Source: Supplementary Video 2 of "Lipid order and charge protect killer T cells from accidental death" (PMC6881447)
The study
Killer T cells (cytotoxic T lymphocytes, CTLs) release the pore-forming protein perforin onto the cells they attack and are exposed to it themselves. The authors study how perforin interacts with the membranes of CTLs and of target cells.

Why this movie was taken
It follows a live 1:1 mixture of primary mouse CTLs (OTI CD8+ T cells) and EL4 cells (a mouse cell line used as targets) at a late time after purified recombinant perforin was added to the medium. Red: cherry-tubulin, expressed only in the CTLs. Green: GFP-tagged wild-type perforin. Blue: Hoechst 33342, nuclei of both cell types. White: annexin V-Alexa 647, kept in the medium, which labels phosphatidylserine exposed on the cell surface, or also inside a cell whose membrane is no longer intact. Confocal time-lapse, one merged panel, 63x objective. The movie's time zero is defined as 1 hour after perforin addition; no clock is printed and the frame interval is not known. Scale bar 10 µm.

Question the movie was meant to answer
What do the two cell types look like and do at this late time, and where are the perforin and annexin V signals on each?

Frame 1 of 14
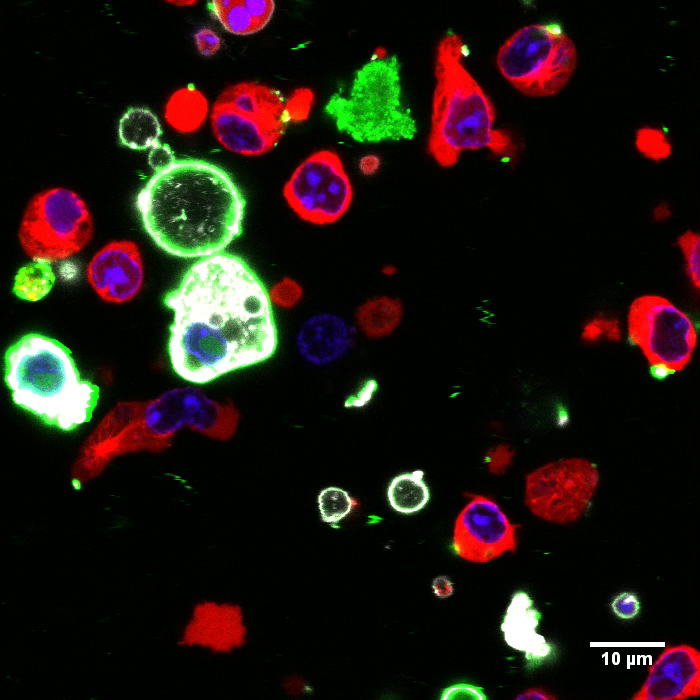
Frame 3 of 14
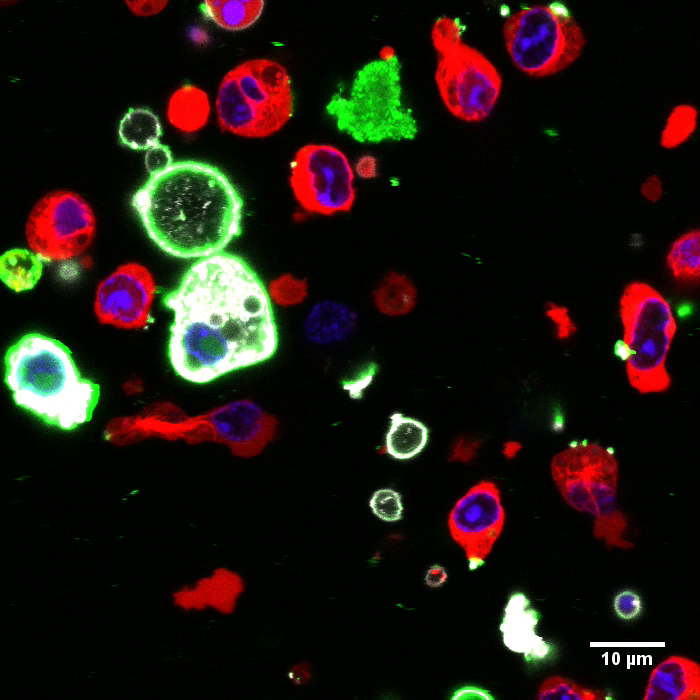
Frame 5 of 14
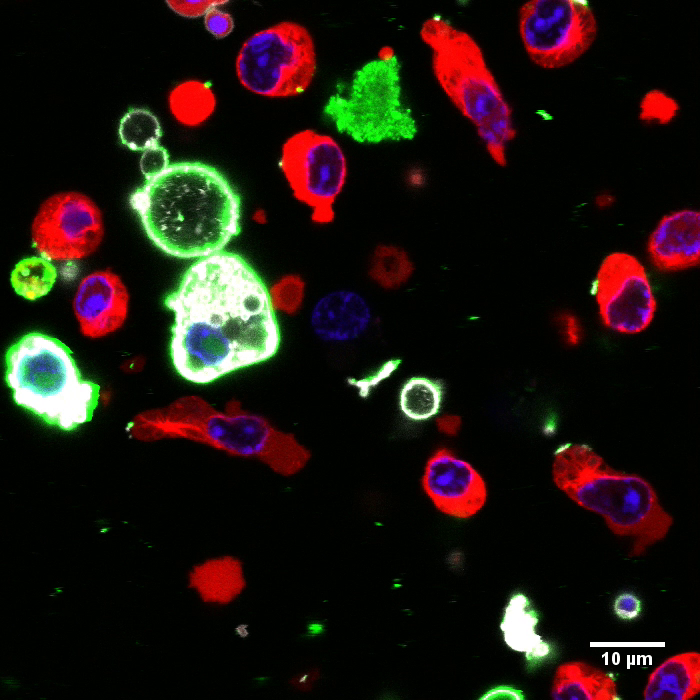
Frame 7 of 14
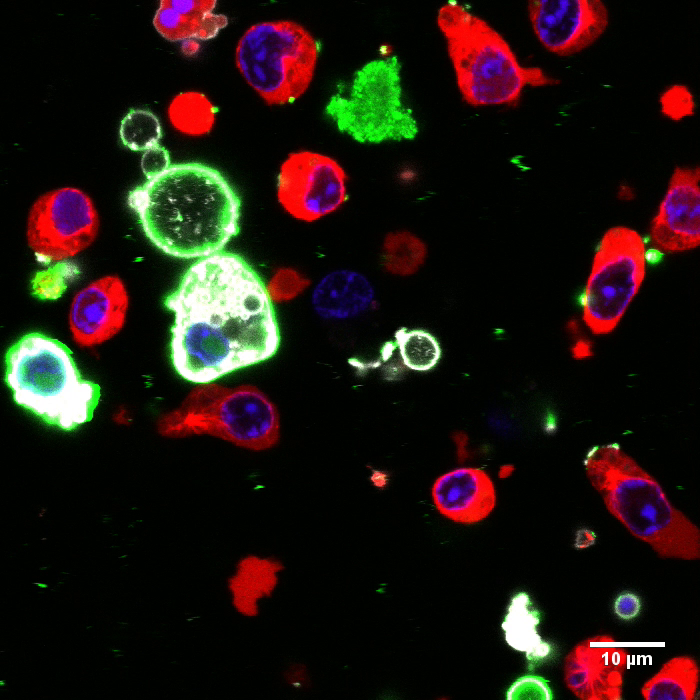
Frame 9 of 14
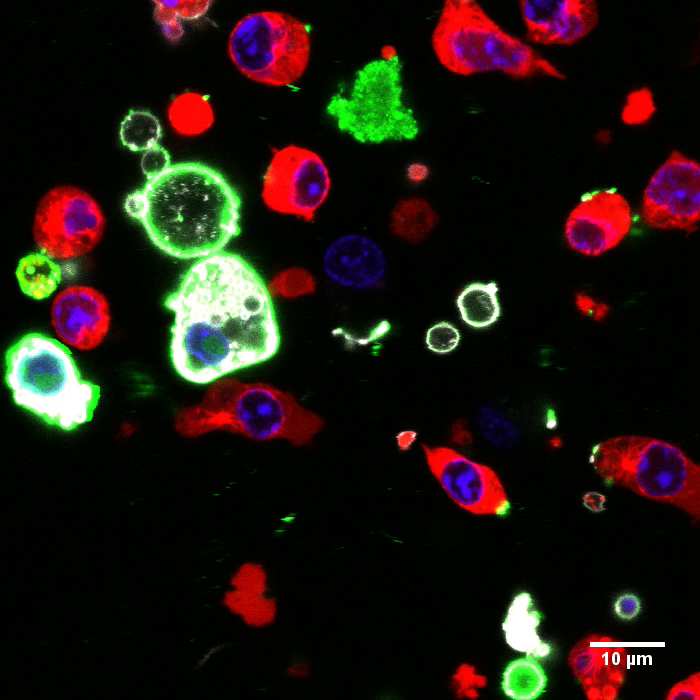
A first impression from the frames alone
Perforin and annexin V separate in both directions, so exposed phosphatidylserine alone may not explain where perforin binds. Seen: the dying CTL and its fragments have annexin V rims, and several small cherry-positive particles also bind annexin V, with little visible perforin for most of the movie. The flat granular patch is rich in perforin in every frame with no obvious annexin V. CTL foci, free vesicles and corpses often carry both. Known: annexin V binds phosphatidylserine, and perforin needs calcium and is sensitive to lipid packing. Inference: exposed phosphatidylserine may be neither sufficient nor necessary for visible perforin accumulation; packing, timing of exposure or membrane damage may decide. Annexin V could also mask the lipid, the dying cell may have exposed it after free perforin was used up, and the patch may be perforin on glass. The merged, partly saturated display limits this reading.

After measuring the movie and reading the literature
Dying killer T cell carries little perforin
An hour after perforin was added, one dying killer T cell and a few red fragments carried an exposed-phosphatidylserine label with almost no perforin, while one flat patch carried perforin with little or no such label; late exposure or the nature of the killer-cell membrane could explain the first, and the movie cannot decide.

What is untested comes first: nobody measured when the dying killer T cell (CTL) exposed phosphatidylserine (PS), or how much usable perforin remained at one hour. Neither can be recovered from the movie, so the cause stays inferred.

What is seen is real. Subtracting the shared white of annexin V leaves the perforin green. On one dying CTL the median remainder is 0-8 of 255 in 14 of 14 frames; a dead-cell ghost gives 82 and vesicles 34-47. Recurring cherry/annexin particles give 1-10. The separation is not absolute: perforin foci lie on or beside the dying cell in frames 1-4. One static patch has green near 200 and at most about 14 of annexin, within compression noise.

Video 1 offers a partial test. Before perforin, 49 of 49 annexin detections were perforin-free; in five sampled frames from 16 to 28, 0 of 47 were. These are repeated detections, not independent cells. One dying cherry-positive cell, annexin-positive beforehand, began to turn green within about half a minute. So PS-exposing surfaces can take up perforin with annexin V present. Later, the only perforin-poor annexin object in sampled frames was one bright cell. Field perforin stopped rising about five to six minutes after addition, and calcium is known to inactivate free perforin on that timescale. Late exposure of PS is therefore the leading account, at about 50%.

Several measurements cut against certainty. Perforin signal at one hour still rises slightly, 0.35% per frame. The late Video 1 cell arrived from out of focus, so its exposure time is unknown. In Video 2, 44 of 50 perforin-poor annexin detections are cherry-dominant. They may share a CTL membrane that binds perforin poorly, as living CTLs do, though retained cherry also marks recent death. I give this rival 25%.

The reverse direction, perforin without PS, is ordinary: the paper reports it for EL4 cells, and 69-76% of perforin pixels in four Video 1 frames lack clear annexin V. The patch may be EL4 membrane or perforin on glass; one EL4 surface seen en face is similar.

Supplementary Fig. 9 is frame 1 and shows these objects unmarked. The authors plot 83% and 78% overlap, and later work shows that packing and charge both matter. "PS is not necessary" is known; "PS is not sufficient" is not established. What remains is one perforin-poor dying CTL with fragments, worth a second pulse of fresh perforin on pre-killed CTLs.

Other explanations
1. CTL-derived membrane stays poorly receptive to perforin even after exposing PS, about 25% (raised after recounting). For: 44 of 50 low-perforin annexin detections in Video 2 are cherry-dominant; live CTLs bind less than half as much non-lytic perforin as targets (Fig. 2c); packing blocks binding in models. Against: 1 of 1 annexin-positive cherry cell seen before perforin in Video 1 took some up, as did PS foci on CTLs. Retained cherry also marks recent death, so this does not separate it from timing; and choosing by red dominance itself disfavours perforin-positive objects.
2. Annexin V masks PS, about 8%. For: annexin present throughout. Against: annexin-positive objects took up perforin, and with annexin added first the authors find 83% (CTL) and 78% (EL4) overlap.
3. Weak perforin lost in display or by dimness, about 12%. For: compressed, merged. Against: G about equal to B on unsaturated rims and positives found by the same measure.
4. Other, including annexin on inner-leaflet PS, about 5%. Against: rim staining, cherry retained.
Patch: EL4 membrane remnant about 60%, perforin on glass or debris about 35%, other 5%. Not separable without raw channels and z-sections.

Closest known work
Nearest: PMC6881447 (source, opened in passages), which reports perforin without PS and about 80% overlap; left over is only the description of one perforin-poor dying CTL and fragments.
PMC8704153 (opened in passages): perforin fails to bind gel-phase membrane, binds DOPS as plaques, and excess divalent ions prevent it. Same principle; model bilayers.
PMC8330931 (opened in passages): packing reduces perforin binding to liposomes and protects NK cells. No matching dying-cell comparison in the passages read.
PMC3171411 (opened in passages): perforin itself induces PS exposure; calcium quickly inactivates free perforin. No fluorescent perforin on dying CTLs in the passages read.
PMC8170093, PMC11850619: search results only.

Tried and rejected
Total absence of perforin on the dying CTL: rejected, foci on or beside it in frames 1-4. Annexin masking as main cause: disfavoured. Patch residual as real annexin: compression pattern, upper bound only. Spliced or repeated frames: none in Video 2, frame differences 9-12; Video 1 has a partial and blank frame (5, 6) at perforin addition. Bleaching: patch green falls about 5%. My first version treated the Video 1 ring as annexin-positive before perforin: wrong, it enters view about 30 s after. Testing timing from the late Video 1 cell's annexin onset: failed, it was out of focus. Counting cherry objects with perforin: circular when selected by red dominance. Checks showed the wrong pages and a check could not be shown.

